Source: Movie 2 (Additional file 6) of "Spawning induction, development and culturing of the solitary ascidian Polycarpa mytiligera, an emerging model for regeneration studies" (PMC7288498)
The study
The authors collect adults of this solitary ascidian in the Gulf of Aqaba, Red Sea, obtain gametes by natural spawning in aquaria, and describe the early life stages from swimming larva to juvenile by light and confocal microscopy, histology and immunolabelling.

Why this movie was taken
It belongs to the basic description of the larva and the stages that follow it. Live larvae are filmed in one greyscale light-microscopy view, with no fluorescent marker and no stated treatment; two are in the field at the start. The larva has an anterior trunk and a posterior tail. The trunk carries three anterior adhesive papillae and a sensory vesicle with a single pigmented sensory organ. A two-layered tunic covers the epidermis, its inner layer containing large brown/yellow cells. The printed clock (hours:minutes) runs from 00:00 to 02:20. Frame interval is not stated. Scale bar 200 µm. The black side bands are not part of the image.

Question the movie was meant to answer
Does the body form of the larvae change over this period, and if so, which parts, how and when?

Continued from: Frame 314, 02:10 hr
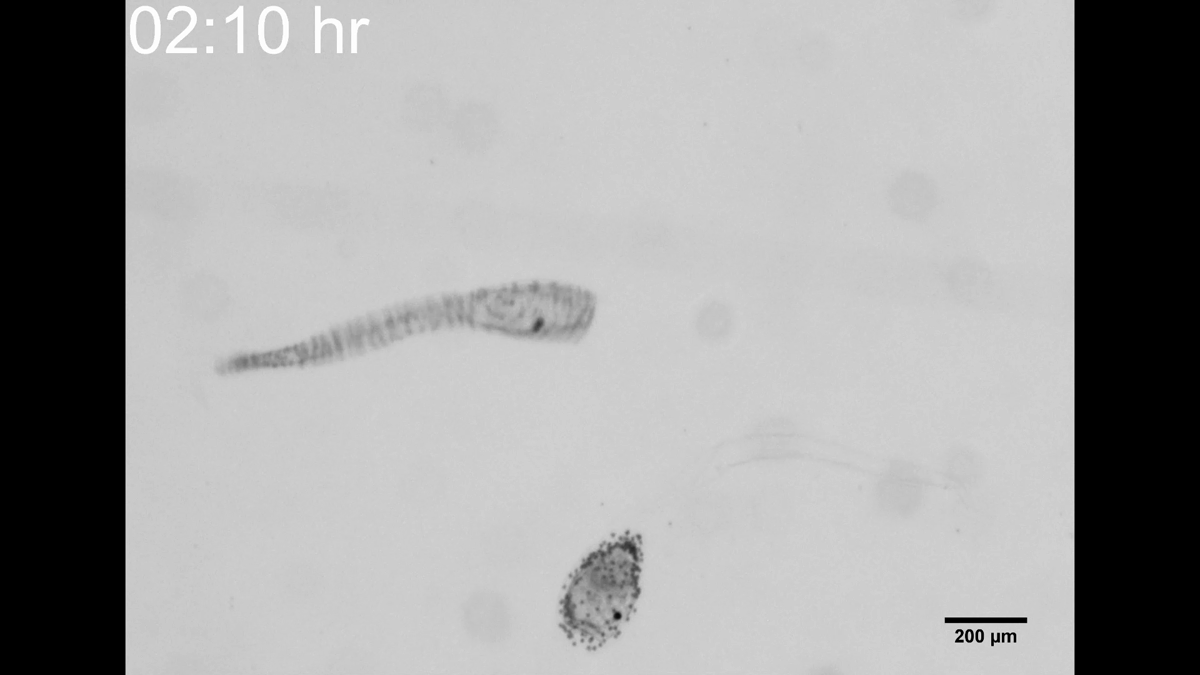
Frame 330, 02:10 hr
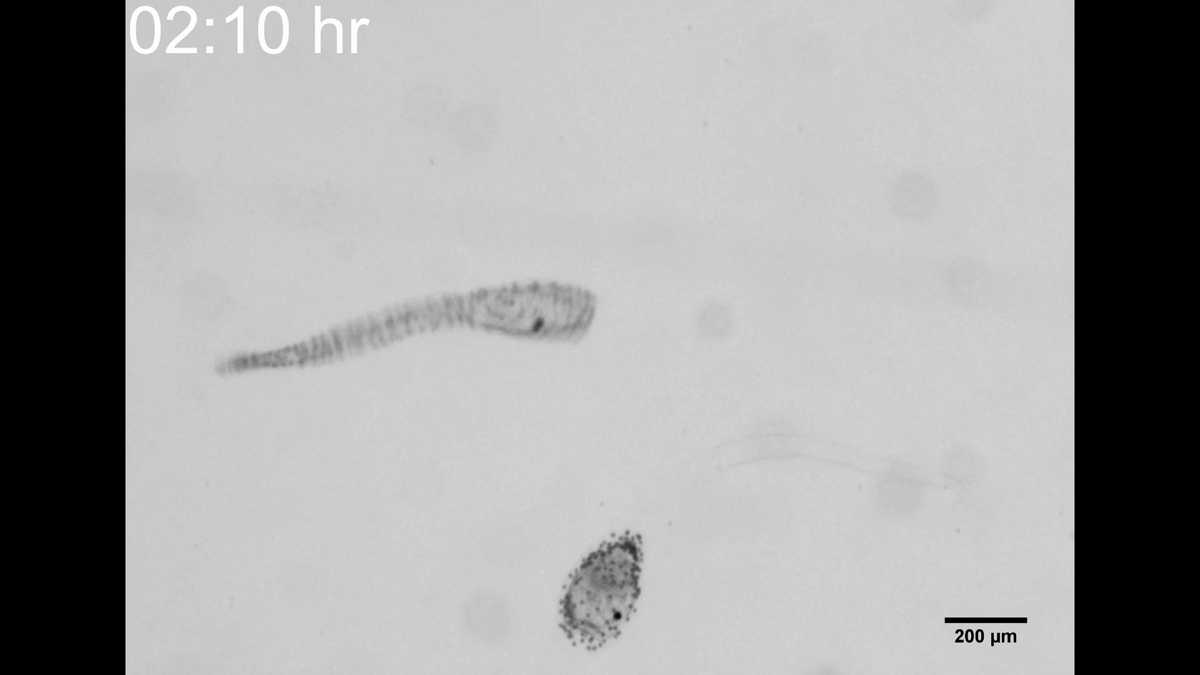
Neither animal changes here. The clock stays at 02:10 and the tunic flecks match one for one, so this is probably the same exposure held on screen. It cannot show whether the tailless animal's halo of cells is still loosening, and the upper larva's unchanged streaks are no further evidence of flexing.

In the tailless animal, the diffuse shade is concentrated in the rear half of the trunk, while the front half, around the pigmented organ, is paler. A retracted tail would enter there, so this supports packed tail tissue, although the trunk's own organ rudiments could also darken it. The empty sheath still has two separate walls, roughly 50 µm apart near its open end, as expected of a hollow outer tunic that has not collapsed.

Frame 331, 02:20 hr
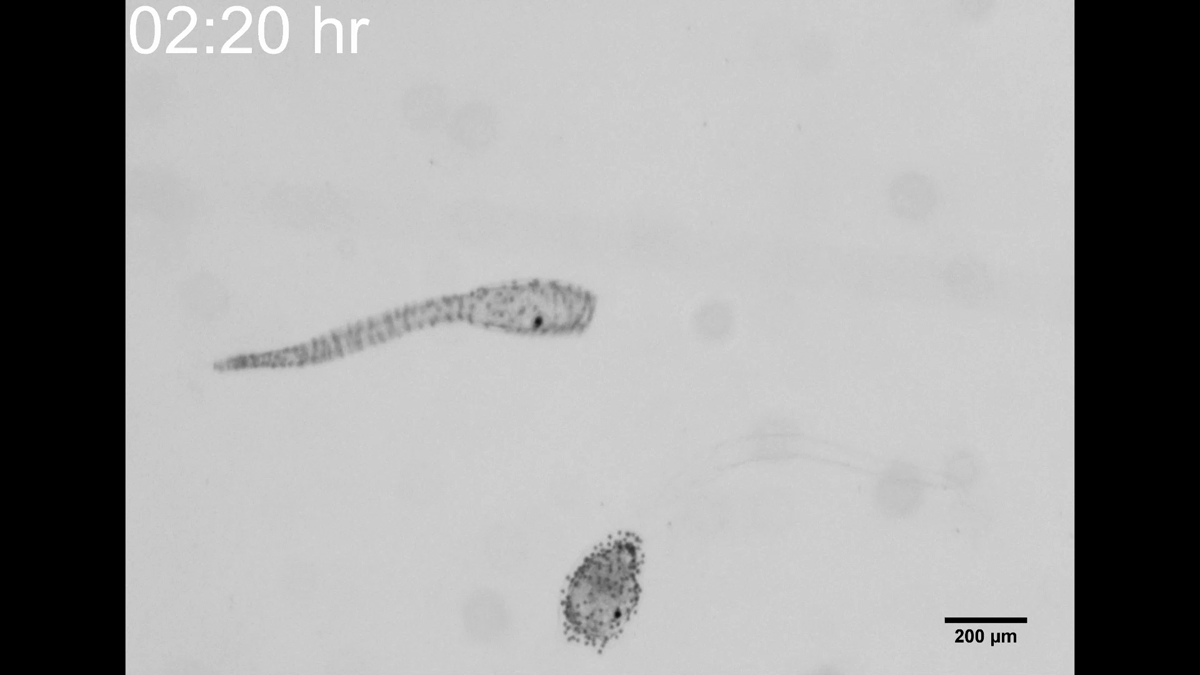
The tailless lower animal has nearly stopped travelling and is now rearranging its covering and rear end. Its length stays near 300 µm, but many crowded tunic cells have separated into single cells, especially around the rear. The body has probably drawn inward or the inner tunic has swollen, though cell migration is possible. A slight waist sets off a small rear lobe at the probable old tail base, while the internal shade remains behind the sensory organ, consistent with resorbed tail tissue. The faint trail from the empty sheath still curves toward the animal along the path its trunk left, as expected if it has slid out of its outer tunic. In Ciona, too, the outer tunic is gone once tail absorption is complete, and tunic cells remain in the definitive tunic (PMC7578030).

The upper larva keeps its full tail. Its rear-trunk streaks have shrunk to flecks but persist at the trunk front, as expected of weaker flexing.

Over 140 minutes, only one larva visibly metamorphosed: its tail retracted mainly between 01:30 and 01:40, its trunk shortened by 01:50 and broadened until about 02:10, and slower surface changes followed. The trigger remains unseen.

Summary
An ascidian larva's muscular tail serves swimming, and ascidians generally dispose of it at metamorphosis by drawing it into the trunk and recycling it. Here both animals kept the full tadpole form for the first hour. The upper larva stayed in place with a full-length tail to 02:20; its changing crosswise streaks are best explained by bouts of tail flexing. The lower larva swung its trunk at 00:50 and arched its tail at 01:00–01:20 without shortening. Its tail tip slid about 40 µm out of its hook by 01:30, and nearly all of the roughly 0.6 mm tail was gone from view by 01:40. That speed points to active contraction, probably of tail epidermis or notochord, rather than cell death alone; it is faster than the 75–90 minutes of Ciona (PMC7578030) and nearer the 15–30 minutes of Styela clava (PMC11988888). An empty sheath, probably outer tunic, kept the tail's arch and even its hooked end. By 01:50 the trunk was shorter and broader, with a shaded rear that probably holds packed tail tissue; it broadened until about 02:10. By 02:20 crowded tunic cells had loosened around it.

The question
Body form changed in one of two larvae. Its tail went first: intact at 01:20, slightly shortened at 01:30, externally gone at 01:40 except for a possible hidden stub. Its trunk then shortened by about a quarter, rear cluster included, to a broader oval by 01:50, and its pigmented tunic cells gathered at the tail base and later dispersed, as the 01:50 and 02:20 frames show. The earlier arch changed posture, not length. The movie answers clearly which parts changed and roughly when, but how only partly: withdrawal fits better than breakage, yet the frames miss most of the retraction and show neither force-producing cells nor tissue breakdown. Two animals cannot establish typical timing.

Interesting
1. The two tunic layers probably behave differently: pigmented cells travelled with the body while a cell-free sheath kept the shape of the tail. The animal seems to slide out of its outer tunic while the inner layer becomes juvenile covering. In Ciona, too, the outer tunic is lost and tunic cells remain in the definitive tunic (PMC7578030). I am fairly confident; labelling the tunic and tracking single cells through 01:30–02:20 stages would test it.

2. The metamorphosing animal moved roughly 0.3 mm forward between 01:20 and 02:20, so firm anchoring by the papillae seems unnecessary for tail retraction. Tunic recoil, body contraction or drift could move it. The movement is clear, the cause is not; side-view imaging of the papillae, with beads to reveal flow, could separate these.

3. The tail held a deep arch shortly before retraction. In Ciona a bend at the junction of trunk and tail marks the start of tail absorption (PMC7578030), so this might be an early step, or unrelated muscle activity; with one animal I have low confidence. Filming many larvae at seconds-scale intervals, with inhibitors of muscle or actomyosin, would show whether bending predicts retraction and which tissue drives each.

